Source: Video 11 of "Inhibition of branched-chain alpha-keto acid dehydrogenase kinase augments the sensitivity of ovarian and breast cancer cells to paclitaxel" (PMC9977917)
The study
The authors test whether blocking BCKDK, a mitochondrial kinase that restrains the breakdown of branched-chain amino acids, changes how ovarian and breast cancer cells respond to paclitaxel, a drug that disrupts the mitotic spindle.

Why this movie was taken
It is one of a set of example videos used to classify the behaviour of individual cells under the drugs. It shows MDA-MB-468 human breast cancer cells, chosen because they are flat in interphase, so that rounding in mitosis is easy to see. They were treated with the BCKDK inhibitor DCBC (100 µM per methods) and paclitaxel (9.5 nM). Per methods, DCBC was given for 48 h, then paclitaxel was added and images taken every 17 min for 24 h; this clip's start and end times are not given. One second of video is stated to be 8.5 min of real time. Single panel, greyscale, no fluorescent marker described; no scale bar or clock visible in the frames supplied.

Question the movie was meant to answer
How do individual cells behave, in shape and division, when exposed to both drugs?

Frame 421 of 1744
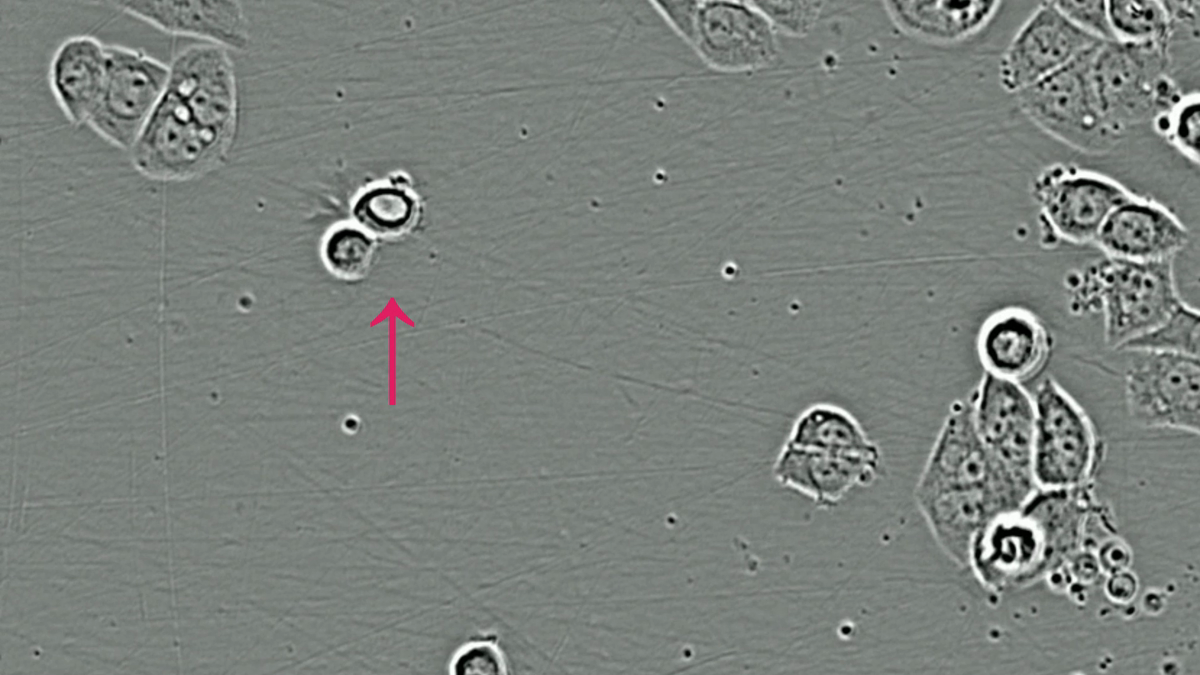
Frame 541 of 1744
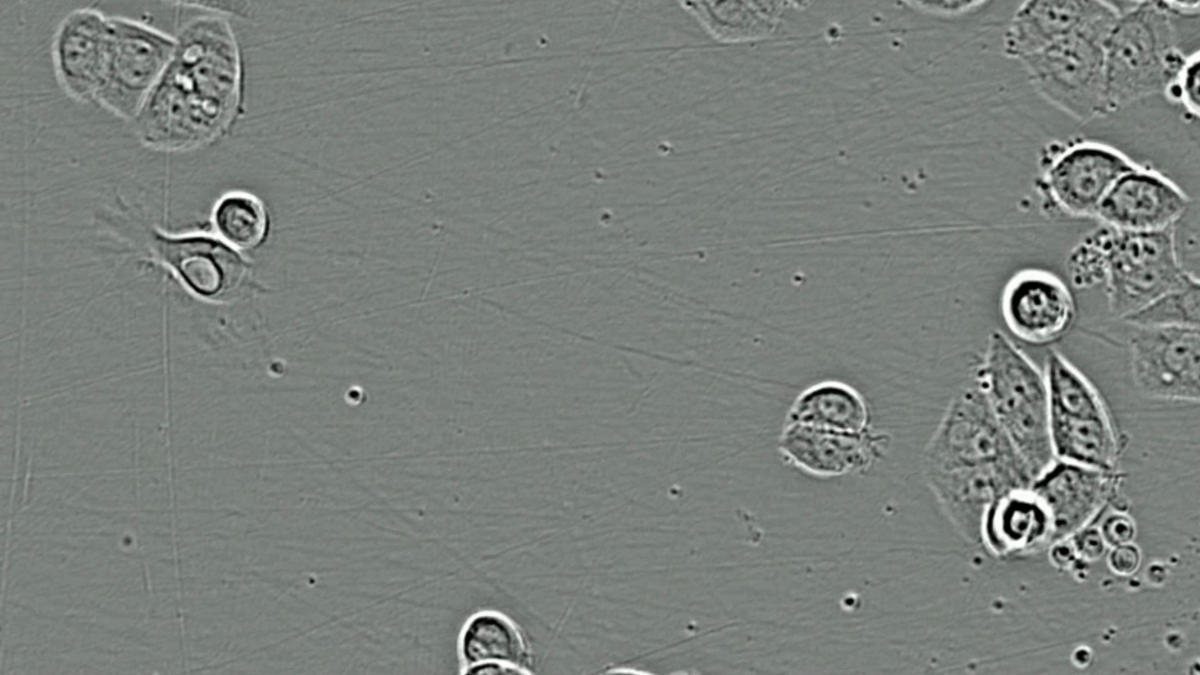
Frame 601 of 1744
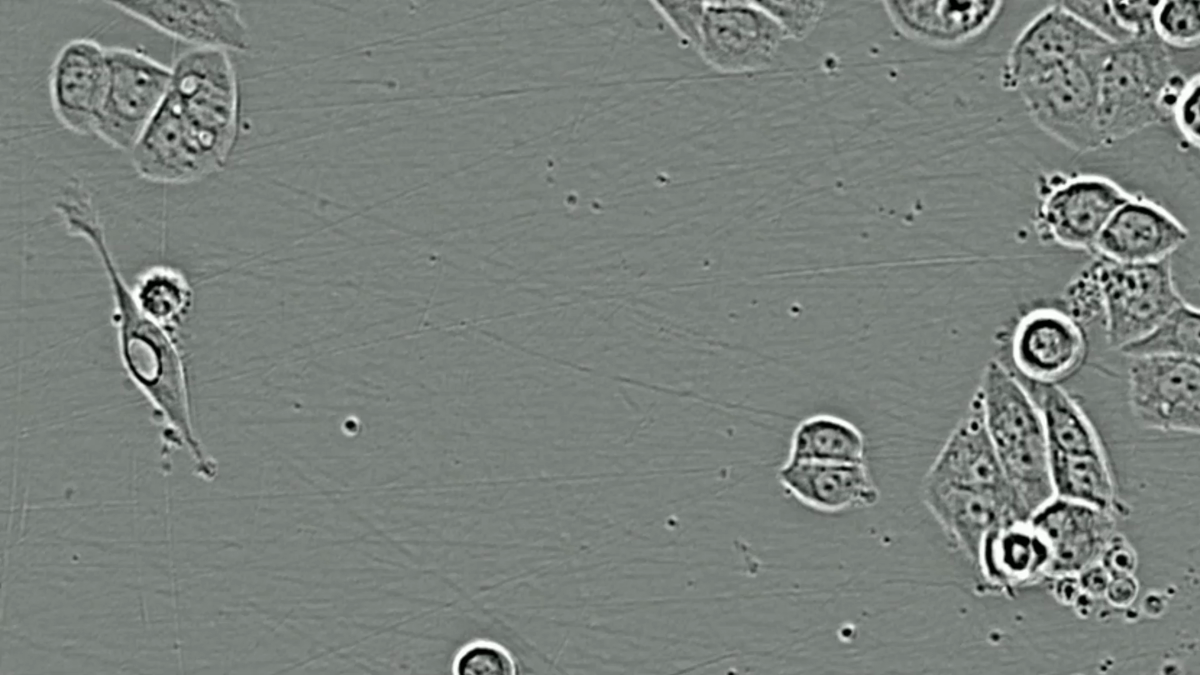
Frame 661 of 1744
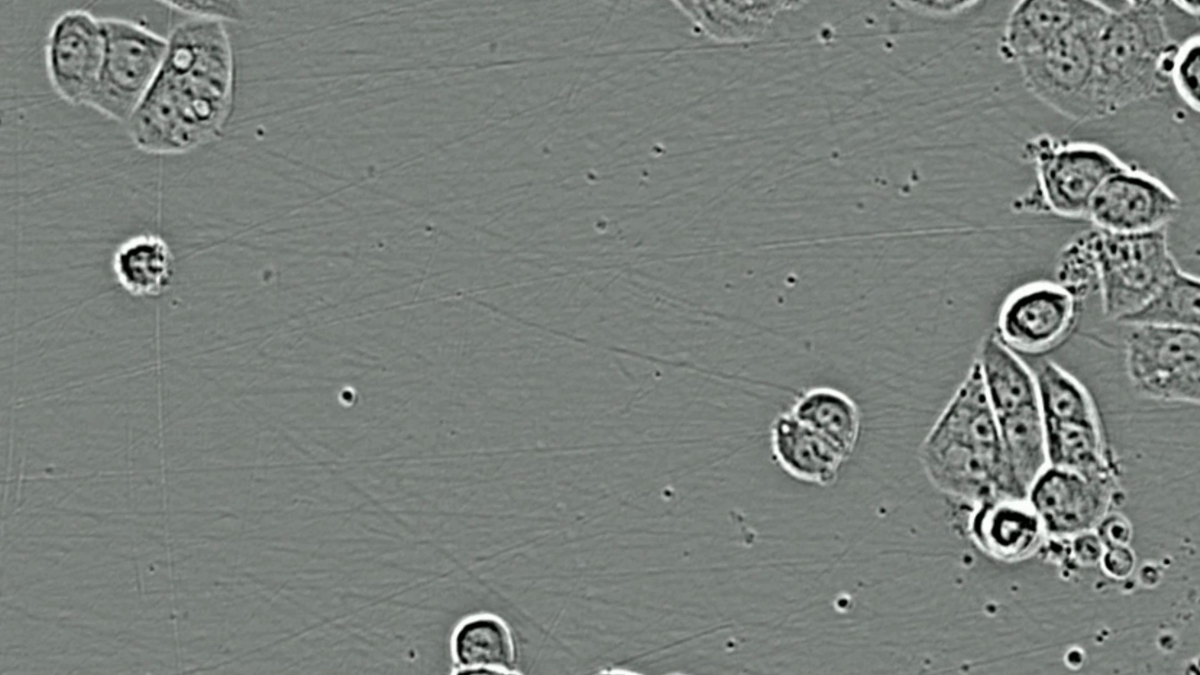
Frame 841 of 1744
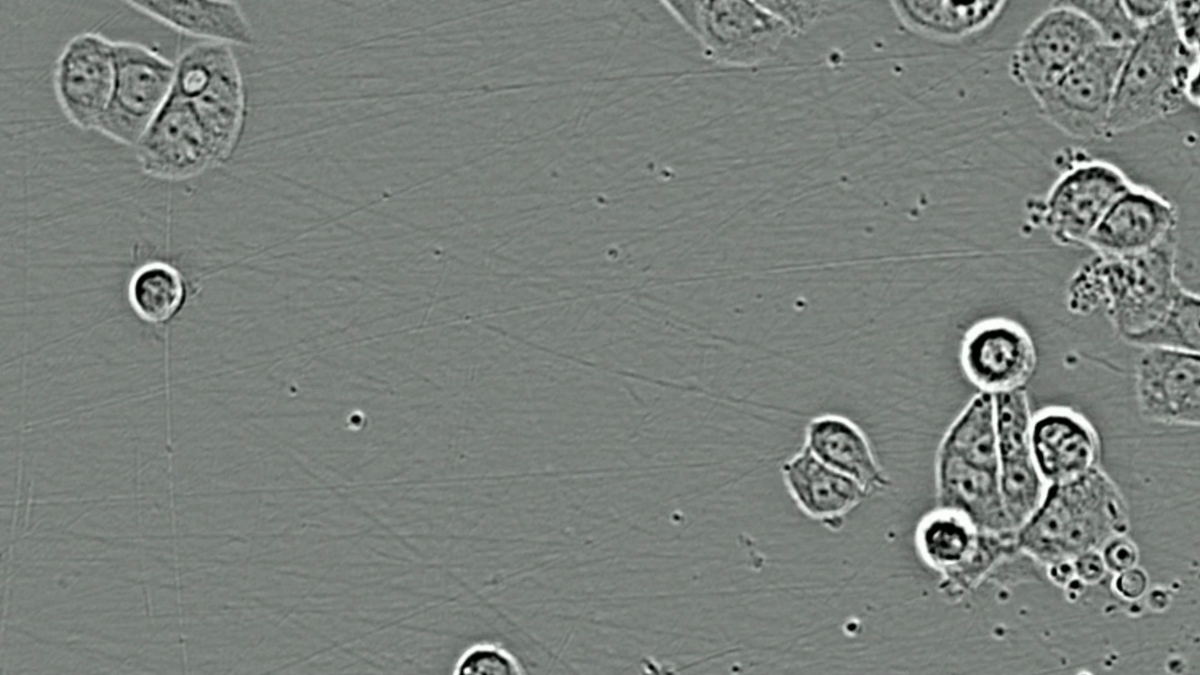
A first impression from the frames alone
The clip's 'reversed cytokinesis' looks more like loss of one daughter than fusion. The frames show a spindle-shaped larger daughter with a bright oval, carrying a small ragged sister (601, 647). One imaging step later (661) only a small, ragged, granular cell remains. It sits where the small sister sat relative to the left-hand island, is no larger than she was, and lacks the bright oval. Inference: the larger daughter detached, and the two did not merge. If so, a shape-based class of reversed cytokinesis would include daughter loss at a 17 min interval. Condensation during fusion remains possible because the event fell between images.

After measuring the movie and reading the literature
Reversed-division example probably shows a lost daughter cell
In the one published MDA-MB-468 example of a cell undoing its division, the single cell left at the end has the size, place and texture of the smaller daughter alone, so the larger daughter probably left the picture between two images, although nobody imaged the moment itself.

The tests that would settle this, dry mass or DNA content and images every minute or two, cannot be run on the file. What follows rests on one event in one clip.

The movie is offered as the example of an MDA-MB-468 cell that starts to divide under DCBC plus paclitaxel and then becomes one cell again. It contains about 30 real images, each held for 60 frames, so the event fell between two images about 17 minutes apart.

Before it there are two unequal daughters. The larger carries a bright oval that seems to come from an inclusion already visible in the mother; the smaller is round and dark. At 646 the larger is a long spindle. At 661 only one small ragged cell remains.

That cell looks like the small sister. It lies 14 px from where she was. Its halo radius is 24.5-25.4 px, against about 24 for her, 28 for the large daughter when round and 34 for the mother. As spheres the daughters sum to 0.90 of the mother, but the survivor is only 0.42 of the sum; by area it is 38-47%. The oval is gone. Condensation after fusion would have to remove over half the cell in one interval.

A similar area measure recognises the only other example, in MCF-7, as a possible merger: 1171 and 1954 px become 3299, later falling to 2447. That is one event with one clean before-image. So loss is seen in one of two example clips and counted in no other cell.

Some results cut the other way. The daughters were still bridged at 376-420. The survivor grew by about 46% in the volume proxy over the next hours, so radius is a loose guide to mass. The sister had been nearly still once before, which weakens the argument that she stopped because a motile partner left.

How the large daughter went is untested. Crawling fully out would need a longer step than any measured (153 px); no floating cell was seen; no debris suggests lysis.

The consequence is modest. The paper calls reversed cytokinesis rare in these cells, about 2% with DCBC plus paclitaxel against 11% with paclitaxel alone, and its fate map shows two of 100 cells. The larger claim rests on MCF-7, which this does not test. No opened passage considers lost daughters. The nearest paper opened separates cytokinesis failure from fusion in heated cells. Losing cells from view is a known tracking problem (abstracts), so only this instance is new.

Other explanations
1) True reversal or fusion followed by condensation (about 0.08). For: a thin bridge still joined the daughters at 376-420, so abscission may have been incomplete, and the authors scored it this way. Against: the survivor would have to lose over half of the volume proxy and the bright oval within 17 min, land on the small sister's position, keep her texture, and stay near that size for hours.
2) The large daughter lysed between images (about 0.03). For: lysis occurs in this condition. Against: no debris at 661, and she was well spread one image earlier.
3) The large daughter is the survivor and the small one was lost (about 0.01). Against: size, position, texture, missing oval.
4) Splice or stage-shift artefact (under 0.01). Against: the neighbouring island and background scratches register across the step with a normal stage shift.
Within the favoured reading, floating off and crawling out of the crop cannot be separated.

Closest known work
NEAREST OPENED: PMC6721694 (keyword passages only): long-term live imaging of heated MCF-7 and MGC-803 cells that separates mitotic slippage, cytokinesis failure and cell fusion. Same kinds of event, different stress and no paclitaxel; daughter loss was not seen in the passages read. PMC9977917 (source, opened): same clip, scored as reversion to one cell. PMC3006339 (opened, keyword passages): fate after mitotic arrest imaged every 15-30 min; loss from view not found in the passages read.
ABSTRACT ONLY: PMC4686175, transit through the field of view as an event to track beside division and death; PMC13106940, tracker that corrects division and fusion mis-assignment; PMC13047055, daughter re-coalescence after failed segregation, so true reversal exists.
LEFT AS NEW: only that this one published example clip is probably a lost daughter. Losing cells from view is a known tracking problem.

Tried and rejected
Fixed-threshold segmentation merged touching daughters; watershed on halo-inclusive masks was used next, then halo-circle fits, dropping fits at 346 and 586. A first area measure in the MCF-7 clip merged neighbours and was replaced by a tighter threshold; even so only frame 3777 separates both pieces from their neighbours. Looked along the bottom of the field for the missing daughter: a flat cell entering from about 1366-1666 has no clear bright oval and cannot be identified with her. The pooled survivor median (26.3 px) was not used because it includes late, flattening images; with it the survivor would be about 0.50 of the sum, still far from a merger. The argument from stillness after the event was downgraded because the sister had also paused earlier.

